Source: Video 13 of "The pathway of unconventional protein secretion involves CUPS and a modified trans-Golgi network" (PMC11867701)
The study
The authors use budding yeast to study how proteins without a signal sequence, which cannot enter the ER–Golgi route, are secreted during starvation. Earlier work defined a starvation-induced compartment marked by Grh1, called CUPS (compartment for unconventional protein secretion). Here they look at CUPS together with proteins of the trans-Golgi network (TGN).

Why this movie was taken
To view both markers live in 3D at high resolution early in starvation. Cells were kept in 2% potassium acetate for 1 h and imaged by super-resolution confocal live imaging microscopy (SCLIM). Magenta: Grh1-2xmCherry, the CUPS marker. Green: Drs2-3xGFP, a transmembrane lipid flippase of the TGN. Both are expressed from the genome; no mutation is mentioned. Single panel, deconvolved 3D rendering with X and Y axes drawn; one grid unit is 0.528 µm. Images are 10 s apart, played at 20× speed; about 16 distinct images, so about 2.5 min. No clock is printed and cell outlines are not marked.

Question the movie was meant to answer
What do the Drs2-labelled structures look like, and how are they positioned relative to the Grh1-labelled structures over time?

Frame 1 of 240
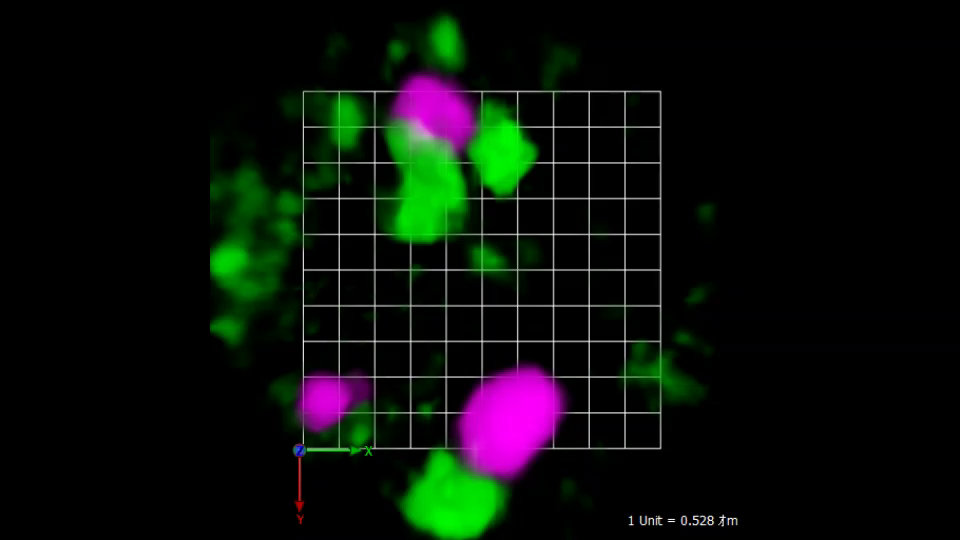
Starved yeast cells are reorganising their secretory membranes, and the two markers follow different parts of that process. Grh1, the yeast GRASP protein, sits on early Golgi membranes and near ER exit sites during growth. In potassium acetate, earlier work shows it gathering into CUPS, a compartment linked to the secretion of proteins that lack a signal sequence (PMC4868542). Drs2 flips phospholipids, notably phosphatidylserine, to the cytosolic leaflet of TGN membranes, which helps vesicles form there (PMC7615381). In growing yeast, the TGN is made of scattered cisternae that mature and disperse within minutes. The movie asks whether Drs2 membranes keep that form in starvation, and whether they merge with CUPS, meet them briefly or stay alongside.

After 1 h, Grh1 is already concentrated in a few compact bodies, the largest roughly 1.5 µm across. Much of the Drs2 is in similarly large structures, one elongated to nearly 2 µm, with fainter small elements around them. The largest Grh1 body abuts a Drs2 structure, and the upper one overlaps the end of the elongated structure. A second Drs2 structure looks as if it touches the upper body too, but a companion view of the same cell from another angle shows it about half a micrometre away in depth. The markers remain mostly separate, with narrow overlap at borders. The compartments therefore look adjacent but distinct; one image cannot show whether the pairing lasts.

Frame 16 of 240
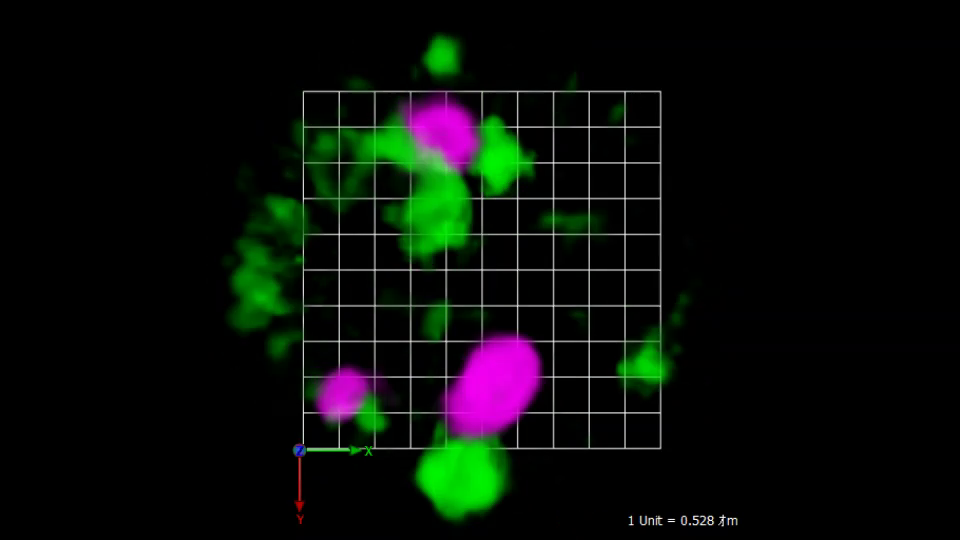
Drs2 membranes stay beside CUPS over the first 10 s, as would be expected if something holds them together, although this interval is short. The whole field draws inward by about 8%, Drs2 and Grh1 structures alike, as a change in depth or display scale would make it do. That accounts for most of the opposite motion of the upper and largest Grh1 bodies. Beyond it, the largest body still moves by about 0.4 µm while its Drs2 neighbour moves far less, yet their border is kept. The upper body stays against its elongated Drs2 partner. Possible links include tethers, membrane continuity or simple crowding; the movie cannot separate these.

The two compartments differ in how much they remodel. Grh1 bodies stay compact and smooth, whereas the elongated Drs2 structure changes outline and now has an arm beside CUPS, reaching toward a fainter, loop-like Drs2 network. The arm also shows from the second viewing angle, so it is not just chance alignment in depth. This fits pliable TGN membrane, perhaps tubulating or joining neighbours. Small Drs2 elements change too much to follow individually. Overlap remains confined to borders, with no sign of merging.

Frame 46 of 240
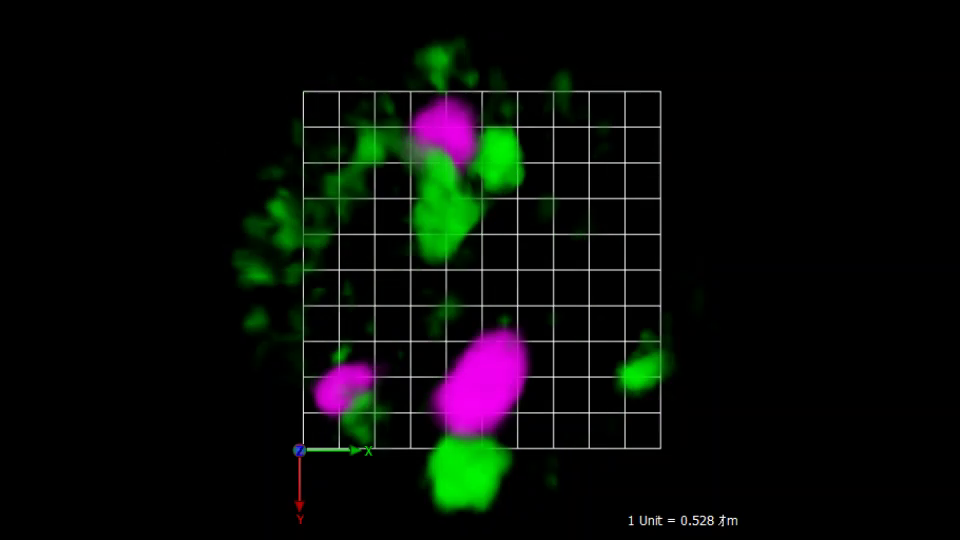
Each of the three CUPS bodies keeps a Drs2 neighbour on the same side for another 20 s, so these pairings now outlast a single chance encounter, although TGN cisternae in growing yeast can also persist this long. The TGN membrane remodels while in place: the Drs2 structure below the upper Grh1 body thins into a trailing form, then becomes a compact wedge, still touching CUPS.

Not all contacts hold. The Drs2 arm beside this CUPS first becomes a separate-looking mass, then leaves only faint signal at the border, so that link was short-lived. Farther away, the faint Drs2 network breaks into changing pieces, probably through tubulation, fission and fusion, or movement in depth.

Grh1 bodies are less rigid than I suggested: the largest rounds up and elongates again, perhaps by tilting, while the smallest becomes bean-shaped where Drs2 nestles against it. This could be close apposition or overlap in depth; the markers still do not merge.

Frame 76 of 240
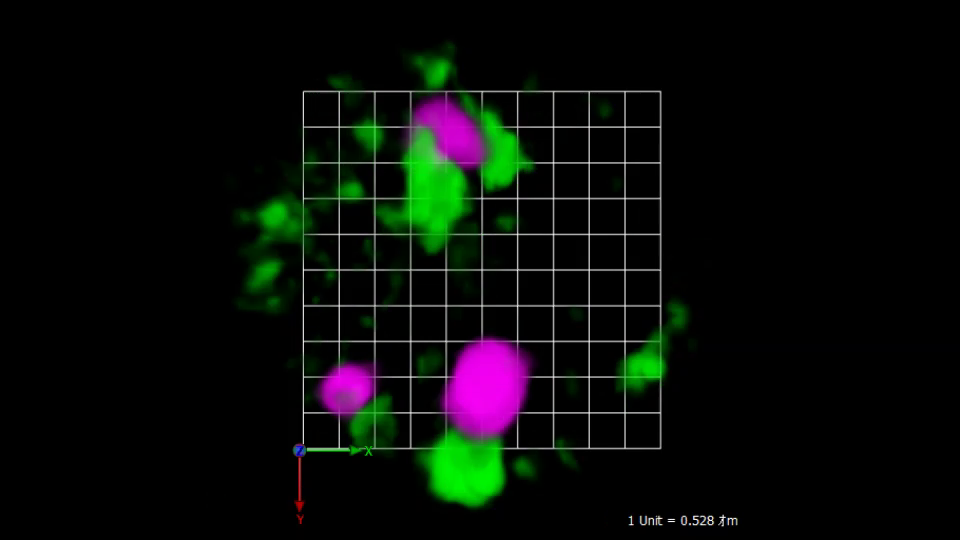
The Drs2 membranes are reshaping around the CUPS bodies without leaving them, so all three pairings have now lasted about 50 s. Beside the upper Grh1 body, the elongated Drs2 structure curves into a crescent along the border, then straightens against its flank. This suggests pliable membrane following the CUPS surface, though nothing here shows material passing between them. The second Drs2 structure changes from a compact block to a longer form along the opposite flank, with a thin extension pointing toward the Drs2 element beyond. From the second viewing angle this extension is still visible, but the structure itself lies 0.3–0.4 µm from CUPS in depth, so here TGN membranes seem to reach toward each other rather than wrap CUPS.

Drs2 beneath the largest Grh1 body develops a dim centre and then looks like a cup facing CUPS; the smallest body's partner also looks hollow. These could be curved or ring-like cisternae, or clustered tubules and vesicles, but overlap in depth could also hide part of the cup. The smallest Grh1 body looks rounder as its partner shifts outward, so its earlier bean shape may have been partly Drs2 overlying it. Meanwhile, the distant Drs2 network becomes sparser, with more isolated pieces.

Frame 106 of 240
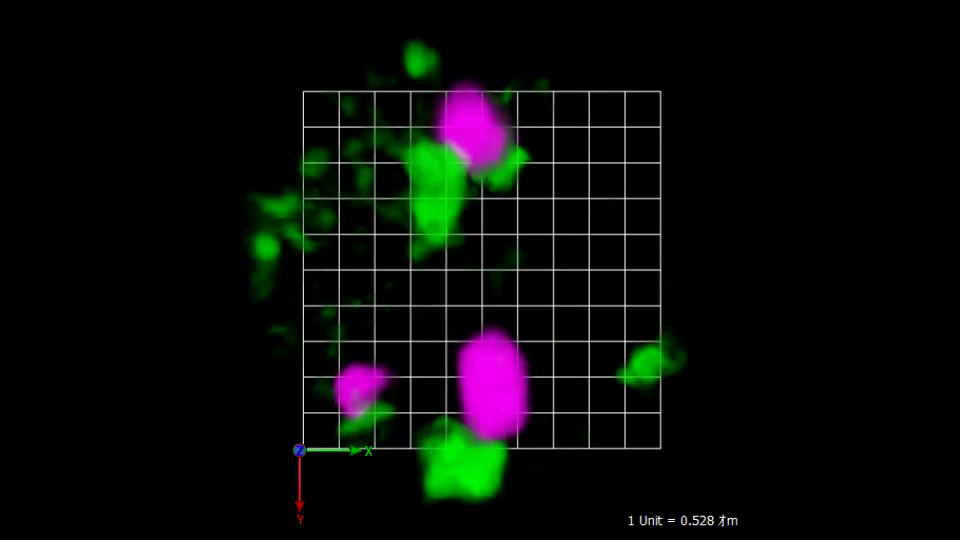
The Drs2 membranes keep contact with CUPS by shifting and reshaping against them, so all three pairings have now lasted about 70 s. The upper Grh1 body moves about 0.4 µm while its elongated Drs2 partner stays largely in place. Their broad overlap shrinks to a thin border, suggesting that much of it was Drs2 lying over CUPS in depth. The move carries the body toward the second Drs2 structure, which ends partly beneath it. From the second viewing angle the gap between these two closes from about 0.3 to 0.1 µm, so CUPS approaches a TGN membrane it was not touching before. A rigid link to the first partner seems less likely than a flexible tether, sliding contact or confinement in a crowded space.

The elongated Drs2 structure also shows an arm about 1 µm long, which breaks into faint pieces within 10 s. The arm is visible from both angles, so TGN tubulation and fission is a better explanation than small elements lining up by chance.

The cup and hollow forms I described were transient: the largest partner becomes blocky, while the smallest fades, then appears as a flat band against its Grh1 body. The Grh1 bodies change outline too, but remain compact and distinct from Drs2.

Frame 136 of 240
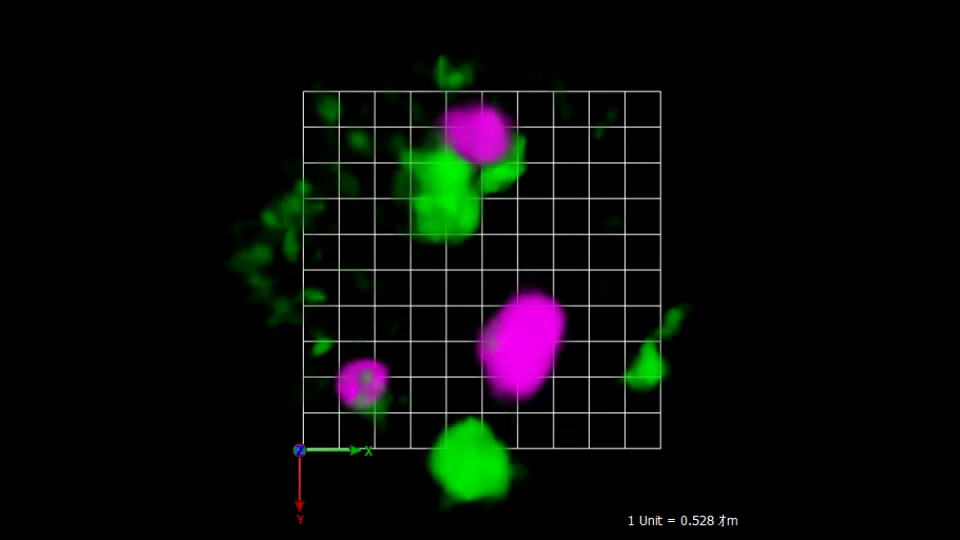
The largest CUPS body parts from its Drs2 partner after about 80 s together, so this pairing can come undone. CUPS does the moving, by roughly 0.7 µm, while the Drs2 membrane stays nearly in place and rounds up. A faint bridge carrying both markers spans the border midway, then disappears, leaving a gap approaching half a micrometre; the gap also opens from the second viewing angle. That could be a stretched tubule or tether giving way, or dim vesicles between them. The separation weakens the idea of a firm, permanent link, but they may meet again.

The upper CUPS body keeps its elongated Drs2 partner at about 90 s; this membrane narrows to a tip at the border, then broadens again. The second Drs2 structure flattens along the other flank, and from both angles it now lies within about 0.1 µm of CUPS, so a new contact may be forming.

At the smallest body, the flat Drs2 band fades while Drs2 patches appear within the Grh1 outline, which looks thinner there. At 90 s the patches coincide with Grh1 from both angles, so chance overlap in depth is less likely than TGN fragments pressing into or crossing over CUPS. This is still not evidence of fusion.

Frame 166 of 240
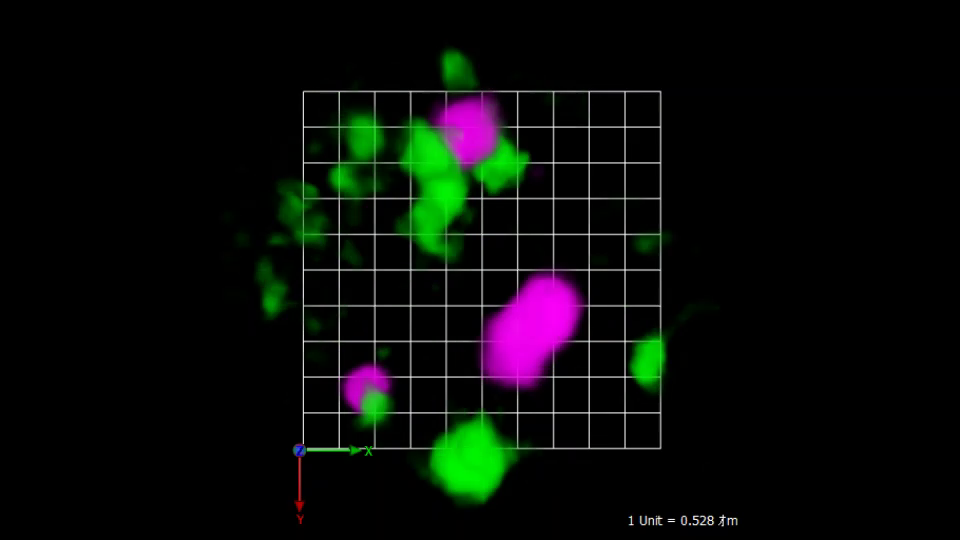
The largest CUPS body and its former Drs2 partner stay apart for 20 s, leaving a gap of just under half a micrometre, so their separation was more than a momentary flicker. The Grh1 body meanwhile tilts, lengthens and develops a shallow waist. It may be bending, or two lobes may be coming into view; nothing shows division.

The other two pairings persist at about 110 s while the TGN membranes remodel. The larger Drs2 partner of the upper CUPS first thins and branches, with an arm toward a neighbouring TGN element and a patch over the Grh1 body. Ten seconds later the arm is gone, and the structure is a curved chain about 2 µm long, its end pressed along CUPS. Tubulation with fission and fusion could produce this, as could reorientation of clustered cisternae.

At the smallest body, the Drs2 patches within the Grh1 outline give way to one compact element at its edge. This favours TGN membrane passing over or indenting CUPS, rather than being absorbed.

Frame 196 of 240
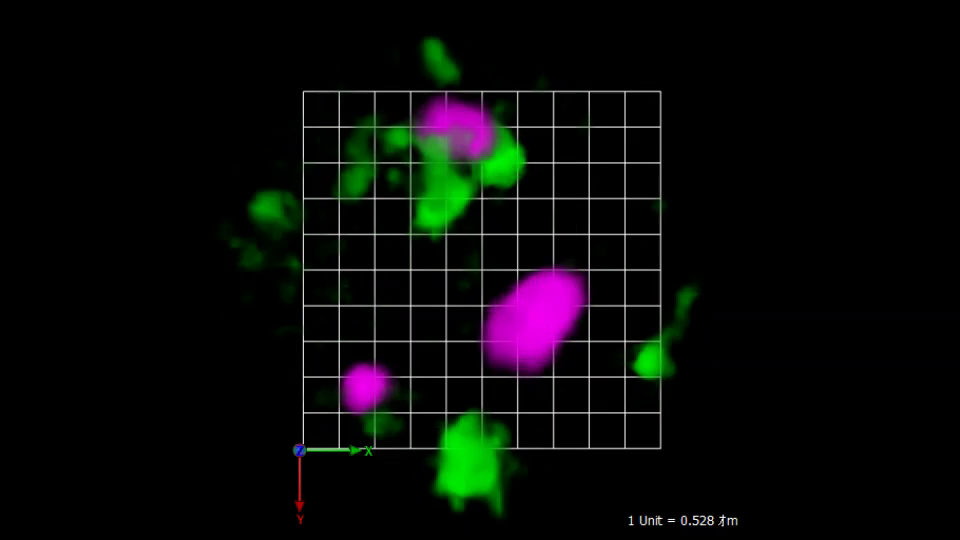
The upper CUPS body keeps its larger Drs2 partner at about 130 s, and this TGN membrane continues to exchange connections with its surroundings. The partner first joins an arch more than 1 µm long, reaching from the CUPS border to outlying Drs2 elements. Ten seconds later the arch is in pieces, another short-lived link here. The arch is continuous from the second viewing angle too, which makes repeated tubulation and fission more plausible than aligned elements. The Grh1 body meanwhile becomes crescent-like, thinner where Drs2 lies against it, probably through indentation or overlap in depth.

The other associations are looser. The second Drs2 structure beside the upper body draws back to about 0.4 µm in depth, then comes nearer again. The largest body has now been apart from its former partner for 40 s, and the gap has grown from about 0.5 to 0.8 µm; its waist has smoothed out, favouring bending or tilting over division. The smallest body's partner moves off its face, then fades to a dim patch near the edge, while Grh1 stays compact. CUPS thus persist as Drs2 contacts change, arguing against stable fusion.

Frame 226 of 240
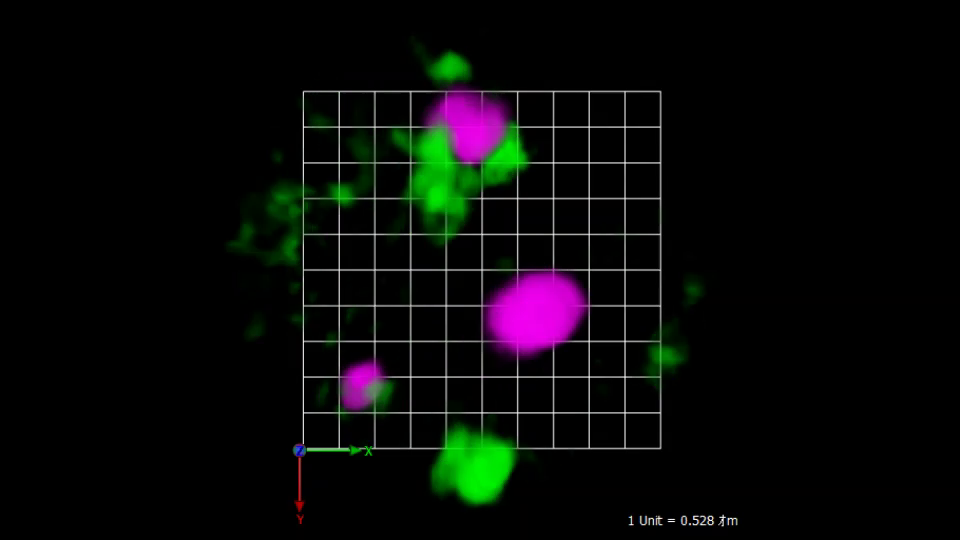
The TGN membranes still cradle the upper CUPS body at about 150 s, and its pairing with the larger Drs2 partner has lasted almost the whole movie. That partner forks below CUPS, then thickens along the flank, while dim signal comes to span the gap to the second Drs2 structure. Seen from both angles, the second structure again lies within about 0.1 µm of CUPS, so this contact seems to come and go. The Grh1 crescent fills out again within 10 s, so it reflected reversible indentation or overlap in depth, not lasting loss of CUPS material.

The largest body's gap from its former partner widens from about 0.8 to 1.2 µm. Its centre ends close to where it began as the body elongates and then rounds up, so tilting or deformation probably adds to the separation. At the smallest body, the faint Drs2 patch becomes a band along its edge, then a compact element overlapping it from both angles, so this contact can weaken and re-form.

An outlying Drs2 structure loses its thin tail, which leaves a separate fragment, consistent with tubule fission. Overall, CUPS remain compact and distinct beside remodelling TGN membranes; contacts range from persistent to reversible, but do not establish exchange of cargo.

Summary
In starved yeast, Grh1 gathers into CUPS, which earlier work links to secretion of proteins lacking a signal sequence. Drs2 marks TGN membrane, where its flippase activity helps vesicles form. After 1 h in acetate, both markers already occupy large bodies, so the movie shows their behaviour but not their assembly.

At 0 s, three CUPS bodies have Drs2 neighbours. All three pairings last to about 70 s, while the TGN membranes bend, branch and probably exchange tubules. By about 90 s the largest CUPS body has moved away from its partner. The gap is about 0.5 µm at 110 s, 0.8 µm at 120–140 s and 1.2 µm at 150 s. The upper body keeps its elongated Drs2 partner throughout. A second Drs2 structure that seems to touch it is first 0.3–0.5 µm away in depth, and comes within about 0.1 µm only at times (70, 90 and 150 s). The smallest body has a partner that weakens and re-forms. The distant, dim Drs2 network loses most of its signal, far more than the large structures do, through dispersal, bleaching or a shift in depth.

CUPS change outline but stay compact. Contact is therefore persistent at one body and reversible at others, perhaps through flexible tethers, or simply crowding. Neither secretion nor cargo transfer is visible.

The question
The movie answers this partly. Drs2 marks irregular structures about 1–2 µm across, some elongated, branched or briefly cup-like, with smaller, dimmer elements around them that could be vesicles or tubules (frames 1, 46, 166). Most large ones lie beside CUPS, but the markers stay largely separate, with overlap confined mainly to borders or small patches. One pairing lasts from frame 1 to 226, another separates (106 to 166), and the smallest varies. A companion movie of the same cell from another angle supports all three, and shows that one apparent contact was mostly stacking in depth.

Drs2 structures are thus dynamic neighbours of CUPS, not stably merged with them. The movie does not establish membrane contact, continuity or internal form. In tomograms, CUPS are networks of tubules and vesicles averaging about 200 nm (PMC4868542), so the largest Grh1 bodies here may be clusters, enlarged by blur. The companion movie is described as one cell, though no outline is shown.

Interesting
1. The large Drs2 structures hold their places for 150 s. Late Golgi compartments in growing yeast last a few minutes (PMC6703704), so duration alone proves little. However, the Drs2 pattern here still resembles itself after 60 s (correlation about 0.8), against about 0.3 in the study's growth movie and 0.4 in a cell starved for 2 h. Early starvation may anchor or cluster cisternae, but the cells and tags differ, and a cluster could replace its members unseen. Imaging Drs2 with Sec7 in growing and starved cells, with photobleaching, would test this.

2. The largest CUPS body moves away while its Drs2 partner stays nearly in place, after a faint bridge carrying both markers appears between them. The partner may be anchored, for example to the cell cortex. I am confident of the separation, which shows from two angles, but not of a tether. Plasma membrane labelling, actin disruption and correlative electron tomography would help.

3. Drs2 arms about 1 µm long appear and break up within 10 s, and Drs2 patches coincide with thinner-looking Grh1 signal. Arms at 10, 60 and 120 s and the patches at 90 s persist in the second viewing angle, so chance overlap is less likely. Tubules may shuttle membrane or press into CUPS, but neither transfer nor continuity is shown. Faster volumes and photoconverted Drs2 would help.

